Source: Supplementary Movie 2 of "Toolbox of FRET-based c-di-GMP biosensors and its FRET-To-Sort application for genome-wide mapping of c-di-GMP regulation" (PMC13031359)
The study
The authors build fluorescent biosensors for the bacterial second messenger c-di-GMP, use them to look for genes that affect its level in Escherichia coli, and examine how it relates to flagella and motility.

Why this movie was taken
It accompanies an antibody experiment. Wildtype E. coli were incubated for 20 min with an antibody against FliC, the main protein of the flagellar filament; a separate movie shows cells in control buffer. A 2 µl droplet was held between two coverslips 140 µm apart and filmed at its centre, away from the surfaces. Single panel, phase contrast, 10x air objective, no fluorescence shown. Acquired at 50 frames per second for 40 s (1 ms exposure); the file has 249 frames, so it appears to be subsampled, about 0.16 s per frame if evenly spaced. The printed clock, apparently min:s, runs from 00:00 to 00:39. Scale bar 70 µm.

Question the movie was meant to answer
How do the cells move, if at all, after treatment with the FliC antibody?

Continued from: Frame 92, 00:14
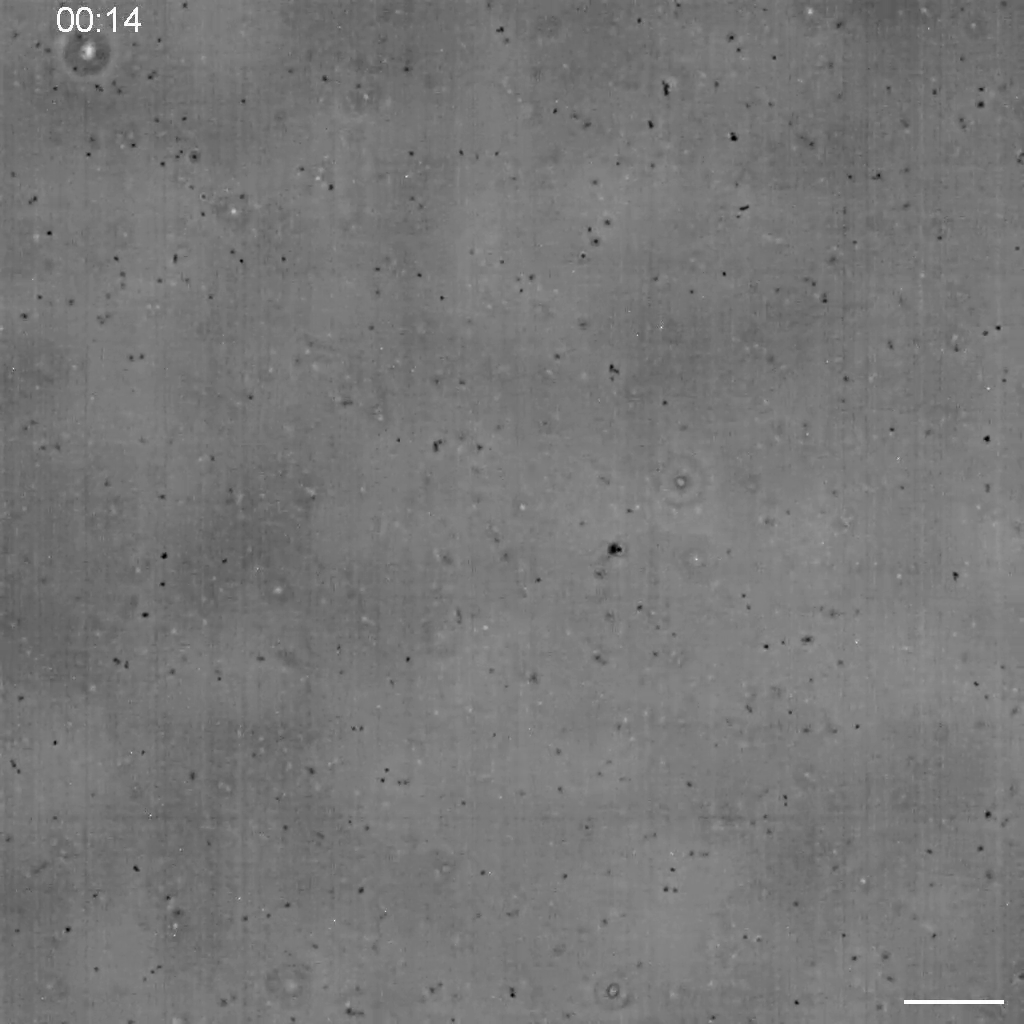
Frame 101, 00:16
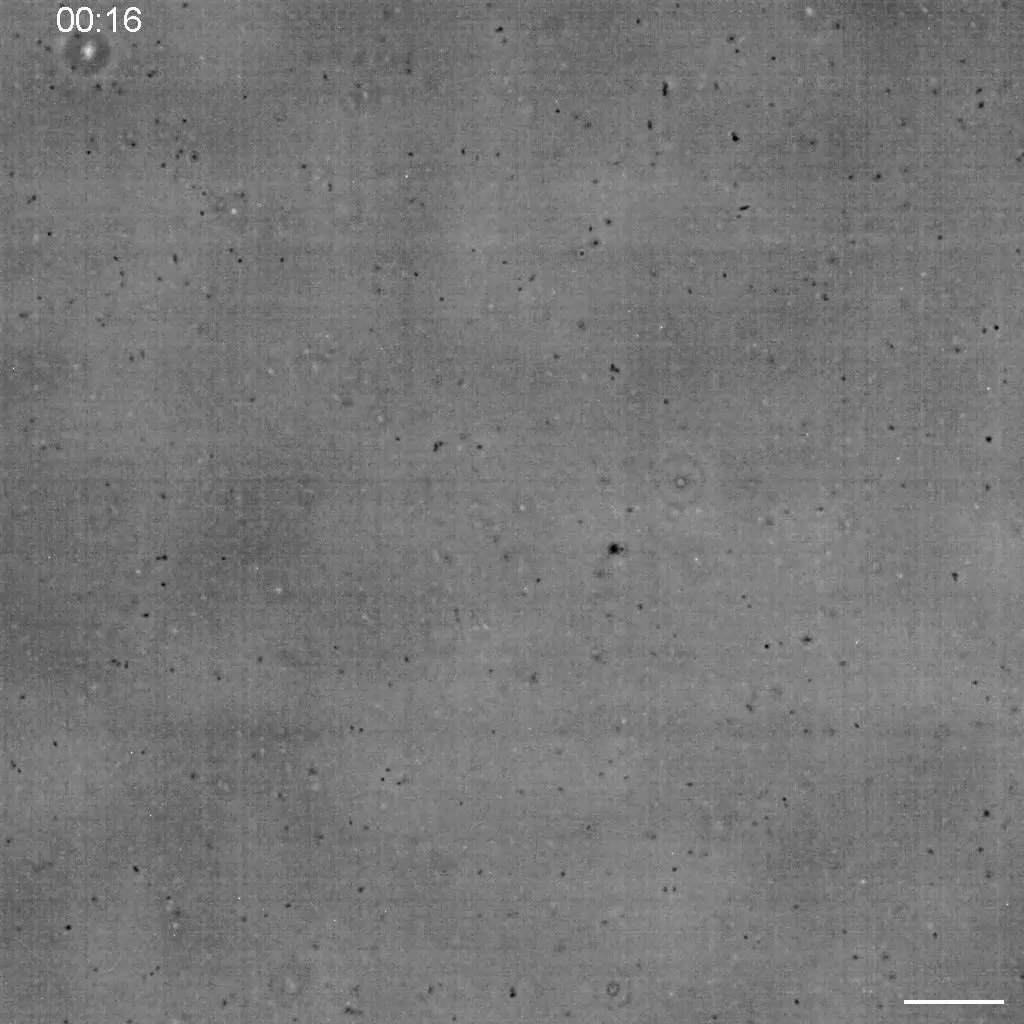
The cells remain unable to propel themselves. Over roughly 1.5 s swimmers in the buffer control move about 6-26 µm, yet the sharply focused cells end about 1 µm from their starting points, and nearly all within 2 µm, in unrelated directions. Diffusion predicts about 1-1.5 µm, so this shorter interval brings the smaller displacement that thermal motion should give.

The compact dark body progressively broadens and resolves again into two parts about 4 µm apart, the reverse of the shortening described in the last note. Attached cells tilting from end-on toward side-on would probably do this. Two separate cells drifting apart in projection would look similar, but the same two parts have now folded and reopened, which favours a lasting link. Septation and separation are far too slow to occur in a second or two. Weak motor torque remains possible.

The compact several-lobed bodies gain no visible recruits.

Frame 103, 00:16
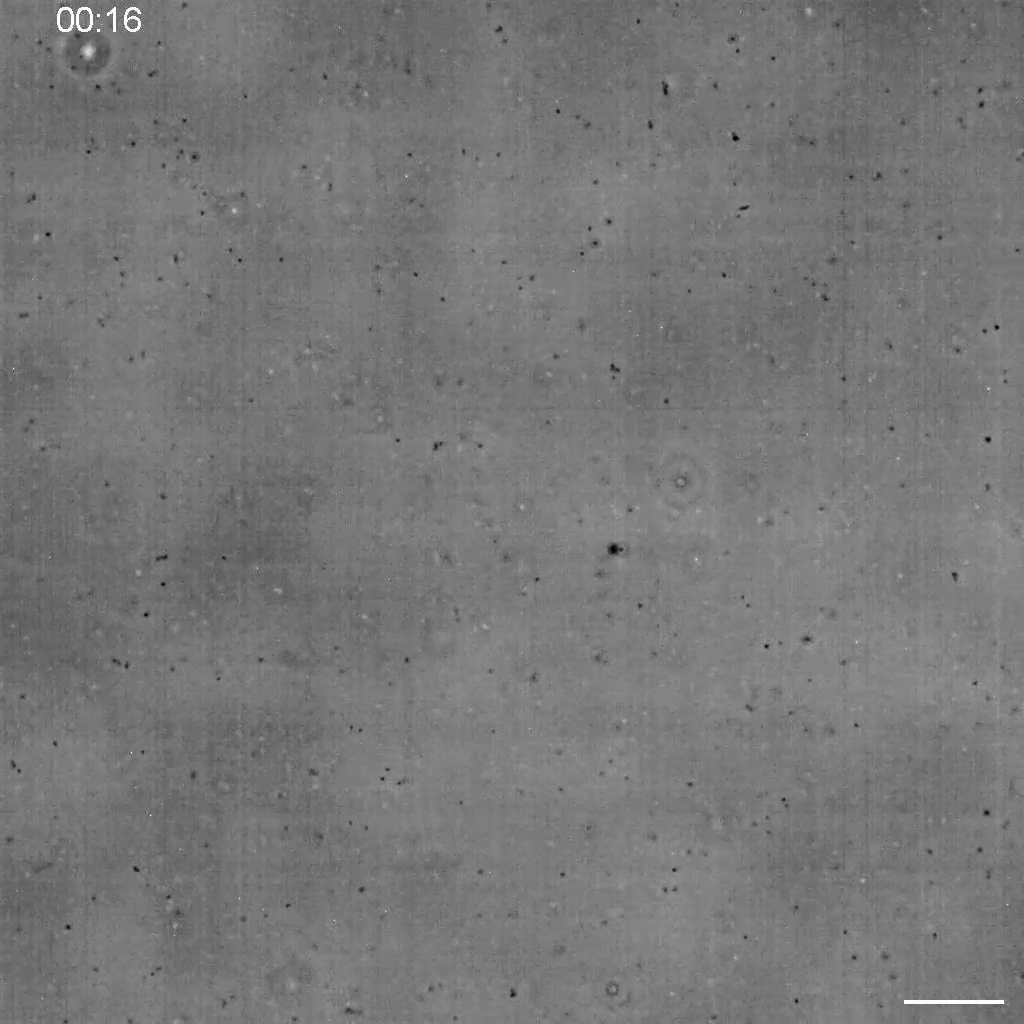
The cells show no thrust over this brief interval of about 0.3 s. Swimmers in the buffer control move about 1-6 µm in that time, yet the sharply focused cells shift by about half a micrometre and nearly all by no more than a micrometre, as diffusion allows. Close neighbours keep their spacing, and the compact several-lobed bodies neither grow nor break up.

The body of two attached parts, now lying side-on, changes its angle by less than ten degrees and keeps its parts about 4 µm apart. That gives no sign of its filaments swinging it end over end, although spin about its long axis would be invisible here, so it cannot tell a stalled motor from one turning ineffective filaments.

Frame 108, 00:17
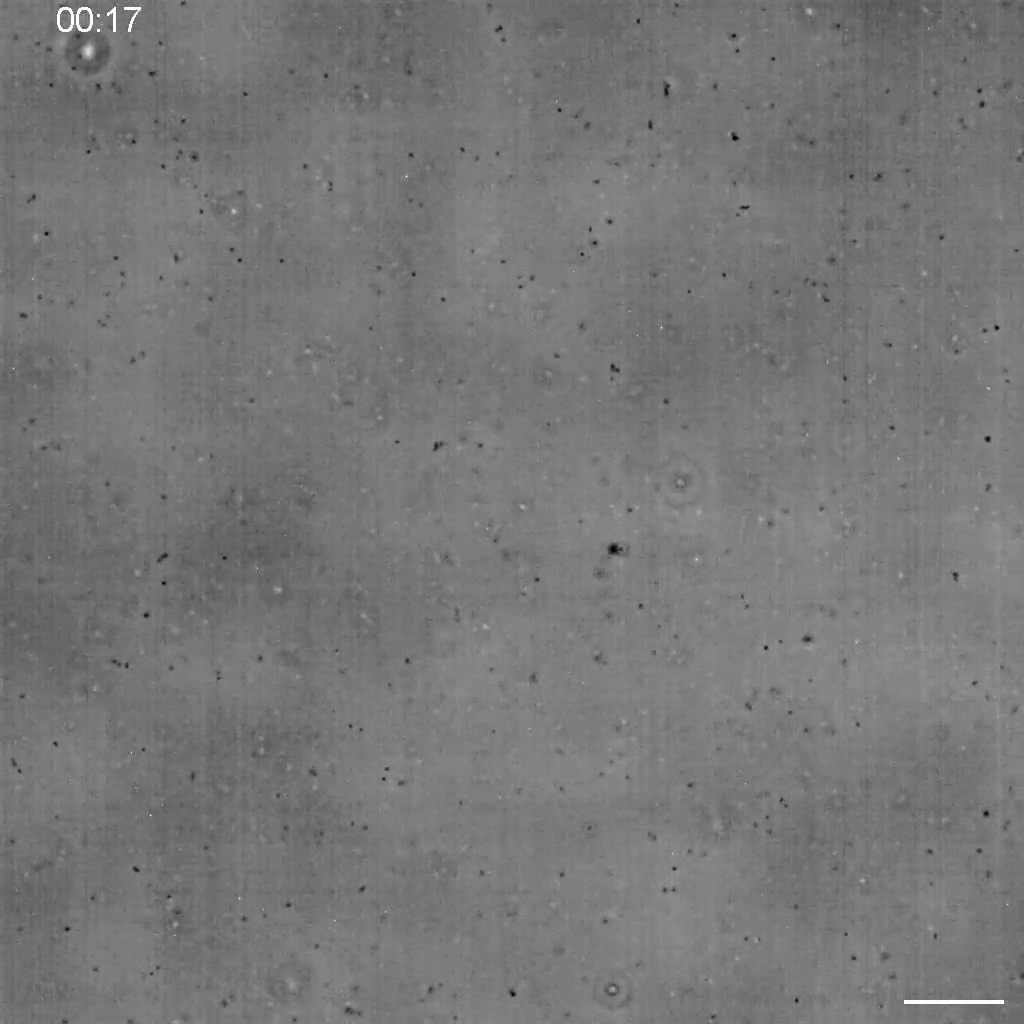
The cells still generate no useful thrust. Over about 0.8 s, swimmers in the buffer control move roughly 3-15 µm, but the sharply focused cells end about 0.7 µm from their starting points and nearly all within 1.6 µm. Diffusion predicts about 1 µm or slightly less, so no propulsion is needed.

The body of two attached parts, which had nearly held its angle in the last interval, turns by about 20° while its parts spread to about 5.5 µm and its centre stays put. That is more than thermal motion should give a rigid object of this length, and a similarly long rod-shaped body elsewhere in the field hardly turns. A loose joint between the parts, which lets each move separately, or weak torque from motors working against jammed filaments could add the rest.

The trio's former third cell and the fainter cell beside it now overlap almost completely in projection, while the other two cells keep their spacing. Loss of motility therefore continues with most cells single and a few close-packed.

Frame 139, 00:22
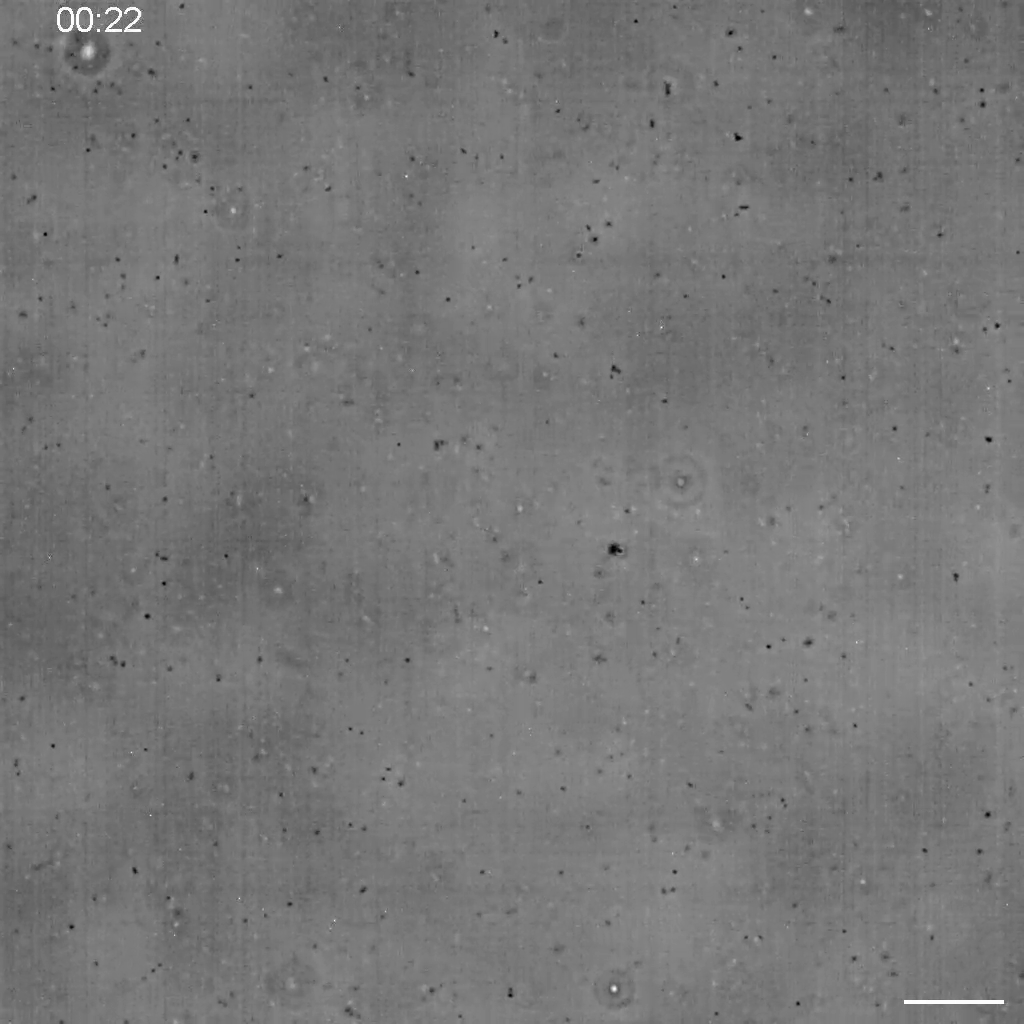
The cells still generate no thrust, now halfway through the movie, so their flagella show no recovery. Over about 5 s swimmers in the buffer control move roughly 15-76 µm net, yet here cells end a median of 1.6 µm from their starting points and nearly all within 4 µm, without a run on the way. The few larger shifts are what diffusion gives among some three hundred cells.

The two attached parts swing by nearly 50° within about 2 s, return toward level and tilt again late in the interval, their common centre hardly moving. They also bend at the junction: by the end the smaller part sits off the axis of the longer one, about 6 µm away. A jointed pair or short chain of cells, linked perhaps through their filaments, explains this better than a dividing cell. The turning is larger than expected for a rigid object this long; the loose joint may account for it, and weak motor torque is not excluded. Steady rotation is, since the swing reverses.

The trio's former third cell and the fainter one merge into a single blurred body, perhaps attached, perhaps only overlapping.

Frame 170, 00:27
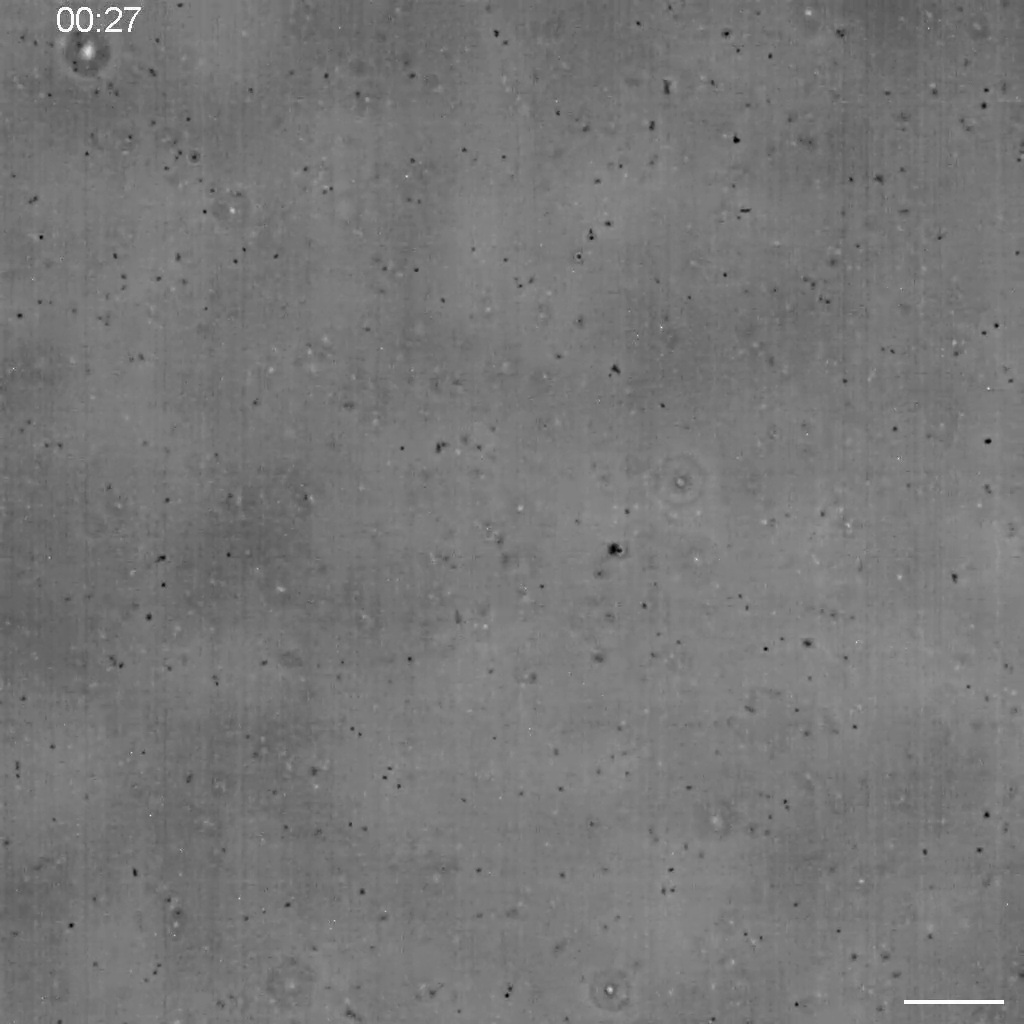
The cells still produce no thrust, so the filaments show no functional recovery across this interval of about 5 s. Swimmers in the buffer control move roughly 15-76 µm, yet here cells end a median of 1.6 µm from where they started and nearly all within about 4 µm, with no run on the way. A slow common drift of about half a micrometre is shared by all cells and is not propulsion. This matches the earlier intervals of similar length, as expected if antibody stays bound and passive diffusion sets the pace.

The jointed pair stays in place while its axis tilts one way, partly back, then the other way again. Its parts start about 6 µm apart and then draw together in projection until they are no longer separate, as they would if the pair tips toward end-on. A steadily driven rotation should not reverse, so the rocking fits a loosely joined body buffeted by thermal motion. Motors switching direction could in principle rock it, so motor activity remains unresolved.

The blurred body beside the former trio sharpens to one compact spot, so the fainter cell is now either attached or hidden. Other compact several-lobed bodies gain no clear members.

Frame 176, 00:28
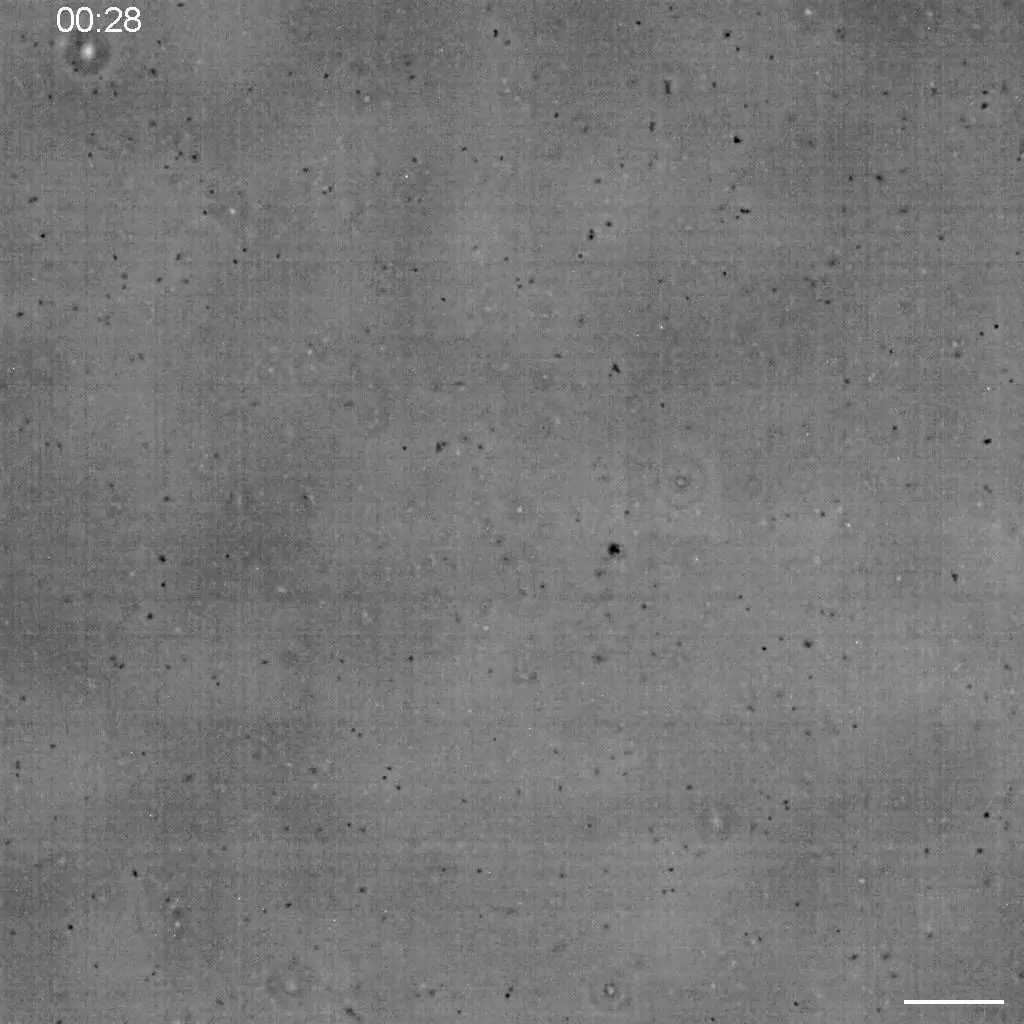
The cells still generate no useful thrust. Over about 1 s swimmers in the buffer control move roughly 4-18 µm, but the sharply focused cells end about 0.8 µm from their starting points, and nearly all within 2 µm, with no run on the way. Diffusion predicts about 1 µm, so the filaments show no sign of working again.

The jointed pair turns in a single direction, through an oblique, then a level, then an oppositely oblique orientation, about 65° in all, while its centre hardly moves and its outline shortens from about 8 to 6 µm. Part of the turn is geometry: a body tipping toward end-on swings quickly in projection for a small turn in space. Even so it turns much more than other long bodies in the field, so a loose joint or residual motor torque may contribute, and so short a one-way turn cannot separate them.

Two nearby cells keep their positions beside it, which argues against local flow turning it.

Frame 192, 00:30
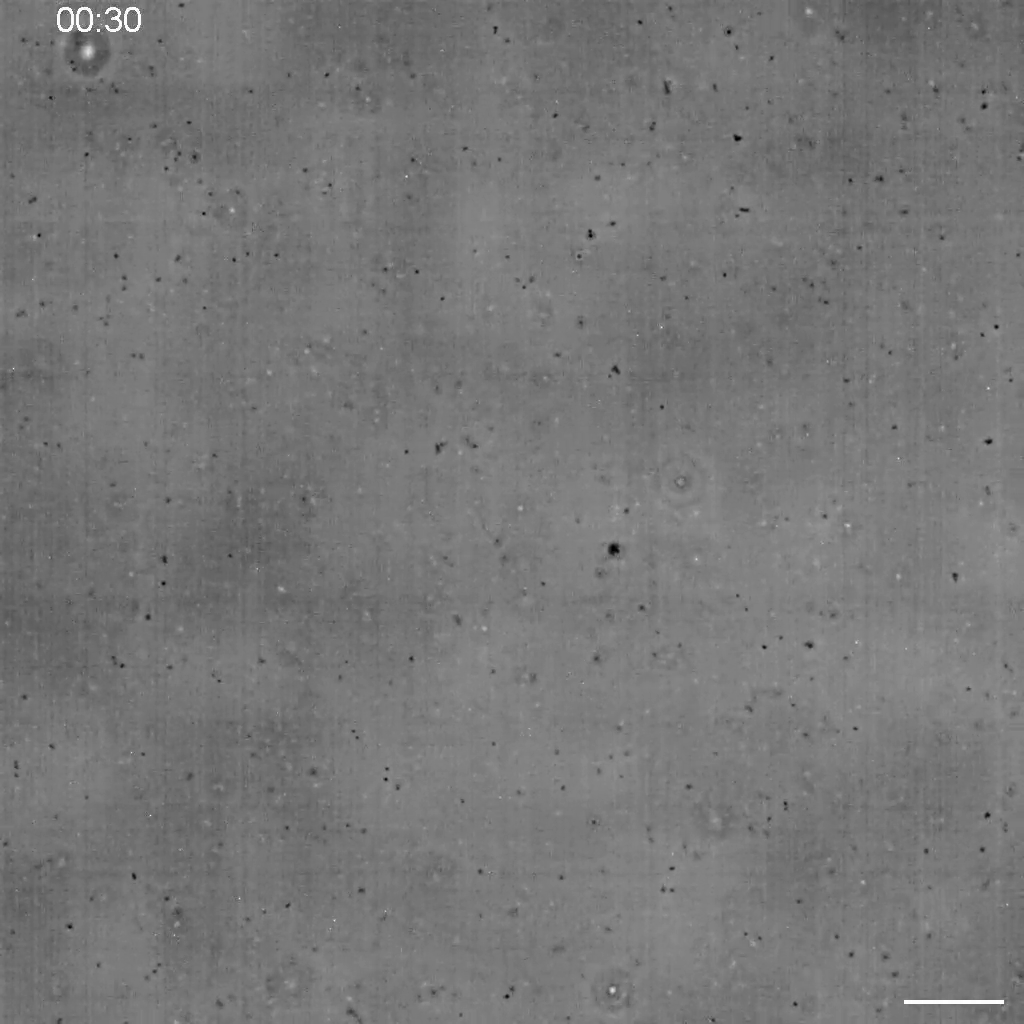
The cells still generate no useful thrust. Over roughly 2.5 s swimmers in the buffer control move about 10-44 µm, but the sharply focused cells end about 1.2 µm from their starting points, and nearly all within 3 µm, in unrelated directions and with no run on the way. Diffusion predicts about 1.5 µm, so the filaments remain without a detectable propulsive effect.

The jointed pair shortens to a compact spot midway, then lengthens again into a narrow body with hints of two parts, while its centre moves little. Attached cells tilting through end-on would probably do this; thermal turning with a loose joint may suffice, and weak motor torque remains possible. Its two neighbours barely move, so local flow is unlikely to be turning it.

The compact several-lobed bodies elsewhere gain no clear members.

